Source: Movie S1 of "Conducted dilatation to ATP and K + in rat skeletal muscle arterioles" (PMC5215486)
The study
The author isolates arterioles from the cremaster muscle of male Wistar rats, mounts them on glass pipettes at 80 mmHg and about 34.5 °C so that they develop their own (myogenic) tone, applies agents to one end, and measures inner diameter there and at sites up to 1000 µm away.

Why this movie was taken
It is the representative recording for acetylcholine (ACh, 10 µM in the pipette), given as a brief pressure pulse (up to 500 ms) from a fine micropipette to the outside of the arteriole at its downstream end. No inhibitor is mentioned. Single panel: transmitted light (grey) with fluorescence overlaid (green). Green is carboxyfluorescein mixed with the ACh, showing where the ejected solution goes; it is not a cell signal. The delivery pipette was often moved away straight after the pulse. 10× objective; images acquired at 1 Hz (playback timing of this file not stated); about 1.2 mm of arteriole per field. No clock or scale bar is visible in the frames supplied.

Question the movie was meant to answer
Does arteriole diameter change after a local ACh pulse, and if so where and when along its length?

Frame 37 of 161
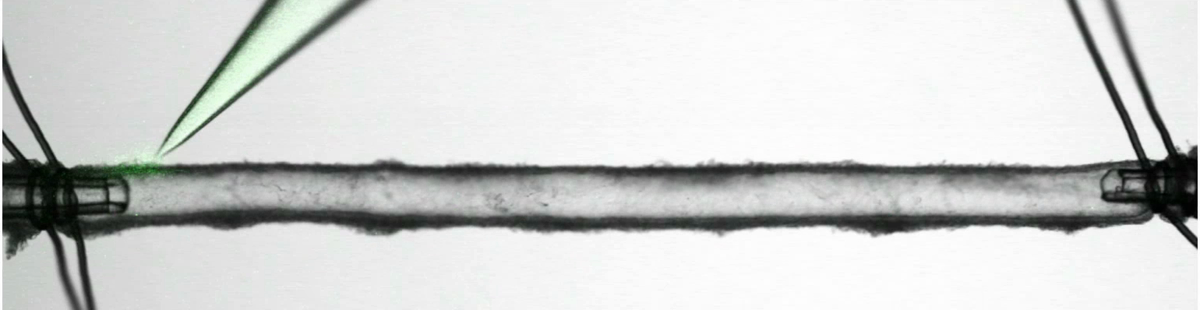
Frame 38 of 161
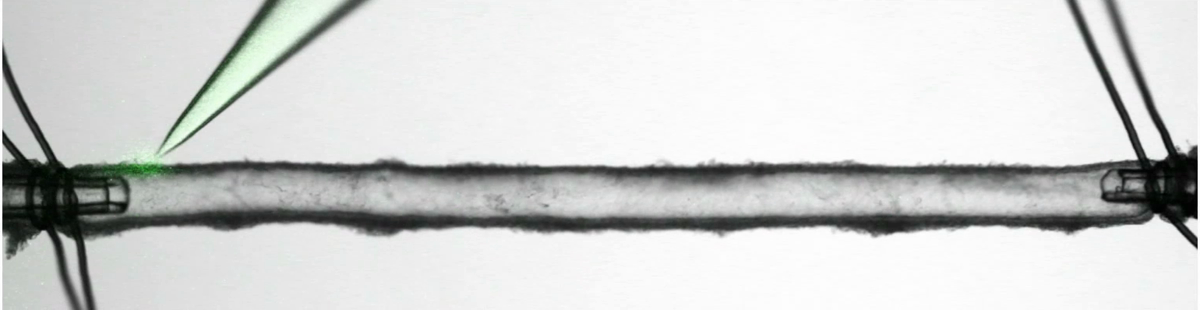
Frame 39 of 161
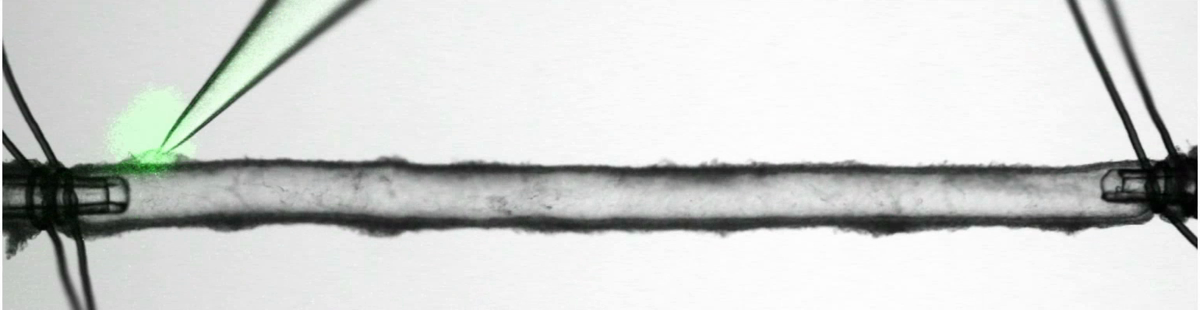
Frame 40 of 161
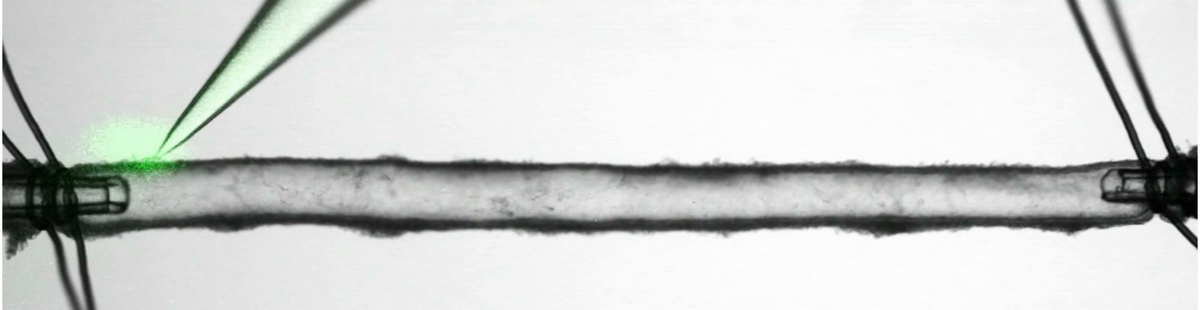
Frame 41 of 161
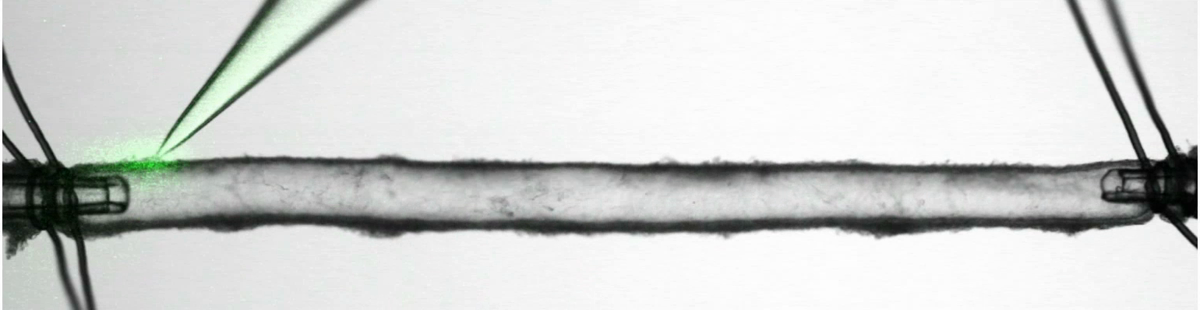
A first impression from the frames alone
Dilation starts before the visible jet, and the rise shows no second step after it. Seen: dye leaks from the approaching pipette and brightens in the wall by frames 33-38. The wall beside the tip is already ~2 µm wider at frame 38, while the large cloud and lifted tissue first appear at frame 39. Local widening then goes about 2, 5, 7, 8.5, 9, 9.6 µm (frames 38-42, 44), one decelerating rise with no later inflection. Inference: if the leak needed ~5 frames to act, a jet response with the same delay would begin near frame 44, when the vessel was almost maximally dilated. Much of the 'pulse' response could then have been set off by dilute leaked ACh, implying high sensitivity or a triggered, near-saturating response. Alternatives: the concentrated jet acts much faster than the leak, a short ejection fell between frames 37 and 38, or the fluorescence and transmitted images of one overlay were taken at different moments.

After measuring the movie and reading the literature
Artery starts widening before the visible drug puff
In the one recording available, a small artery began to widen one frame before the visible acetylcholine puff, probably (but not proven) because drug was already seeping from the approaching pipette, so the puff alone does not time the response.

A small artery from rat muscle received one puff of acetylcholine at one end. Did it widen before the puff? In this one movie, yes. The tests that would settle the cause (trigger log, parked unpulsed pipette, dye-only pipette, faster imaging) are not available, so the cause is inferred.

What is seen. Within about 200 pixels of the pipette, 42 of 43 positions were wider in frame 38, against 0-2 of 43 in frames 36 and 37 and at most 1 of 43 in baseline frames; both walls moved. The step was 12-22% of the final local widening. The puff cloud and the tissue it lifts first appear in frame 39. Frame 38 is not a mixture of its neighbours. Far from the pipette only the lower wall shifted, by about 0.3 pixel; I do not count that.

The likely cause is visible. Solution streams from the pipette as it approaches, and dye builds in the wall from frames 34-36 to between a third and a half of its post-puff level by frame 38. The paper's own bath curve shows acetylcholine acting near 0.1 µM, a hundredth of the pipette concentration. Touch by the tip, almost at the wall by frame 37, is not excluded.

What did not hold up. The rise is sigmoid, not simply decelerating: in all four local bins the steepest step is frame 38 to 39, where the jet appears. At one image per second, a fast jet effect on top of a small leak-driven foot looks the same as a leak-driven response already under way. More than half the maximum was present by then, but a pipette holding 1 µM gave only about 20-25% in this paper, so a dilute leak need not saturate. I had hoped that pipette withdrawal would act as a control. Relaxation does steepen near it at all eight sites, but at four of eight the strongest change is centred one to two frames early, and upstream sites were already re-widening. It decides nothing.

In the paper. Fig 1b, apparently another recording, plots a local rise about 3 s before the acetylcholine mark, then a distinct steep step about 2 s after it. The text searched does not comment. Figs 2c and 3a, with pumped pipettes, show no clear early response. Movie S2 has no pulse pipette.

Conclusion. The early start is real in one of one pulse movies, and a similar foot is already in print, unremarked. Leak is the best explanation. This is a caution about timing and dose; it does not challenge conducted dilatation. A saturating response to leak alone is unproven and now looks unlikely.

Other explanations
1. Jet acting in well under 1 s adds the 38-39 step on a leak-driven foot (about 50% for that step; compatible with the best explanation). For: steepest step coincides with jet. Against: about 2 s lag in Fig 1b. Cannot explain frame 38.
2. Touch or movement of the tip: about 13%. The tip is almost at the outer wall by frame 37. Not excluded, no dye-only control. Needs a conducted mechanical response to explain dye-free widening.
3. Brief unseen ejection between frames 37 and 38: about 9%. For: wall dye under the tip jumps 11 to 28. Against: no cloud or lifted tissue at 38, whereas the later cloud survives into frame 40.
4. Channel offset, codec mixing or drift: about 4%. Against: blend test, static references, cloud and tissue lift in the same frame. A residual far-site lower-wall shift of about 0.3 px at frame 38 is unexplained and may be this.
5. Spontaneous vasomotion: about 2%. Local bins flat for 36 frames.

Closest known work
Nearest: PMC5215486 (opened; source). Same preparation and delivery; Fig 1b already plots a local rise before the pulse mark. New here is only the frame-by-frame link in Movie S1 between visible leak, wall dye, and widening before the jet.
PMC12162255 (opened by passages): mouse cremaster in vivo, 10 µM ACh pressure pulses (200-400 ms, about 30% and 50% dilation), regenerative conduction; no pre-pulse dilation or pipette leak in passages returned.
PMC5949301 (opened by passages): isolated rat cremaster arteries, bath ACh 0.3 µM predicted to give about 60% dilation; no focal pipette.
PMC6221078 (title and abstract only): two-compartment conduction in rat mesenteric artery.
Pipette leak as a confounder of focal delivery is established knowledge; I found no open paper measuring it here.

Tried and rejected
Frame blending: rejected. Drift: 0.15 px or less, but see the unexplained far lower-wall shift. Background brightness: red stays about 248.4-249.7 in frames 33-39. My first 'wall dye' box was on lumen and lower wall; replaced in a check. Tip tracker merges tip and tissue in some frames (y 154 vs 159), so not used for sub-frame contact timing. Measurements against my reading: residual dye sits in the same wall from frame 1 without dilatation; wall dye stays level at frames 44-72 while diameter falls by about half, so dye does not track active ACh; steepest step on the jet frame; withdrawal test not clean (4/8 sites steepest at frame 70; 2/8 fitted breaks before 71); weak response to a 1 µM pipette. S2: branch dye from about frame 85, widening after; slow luminal delivery, so only a weak control.

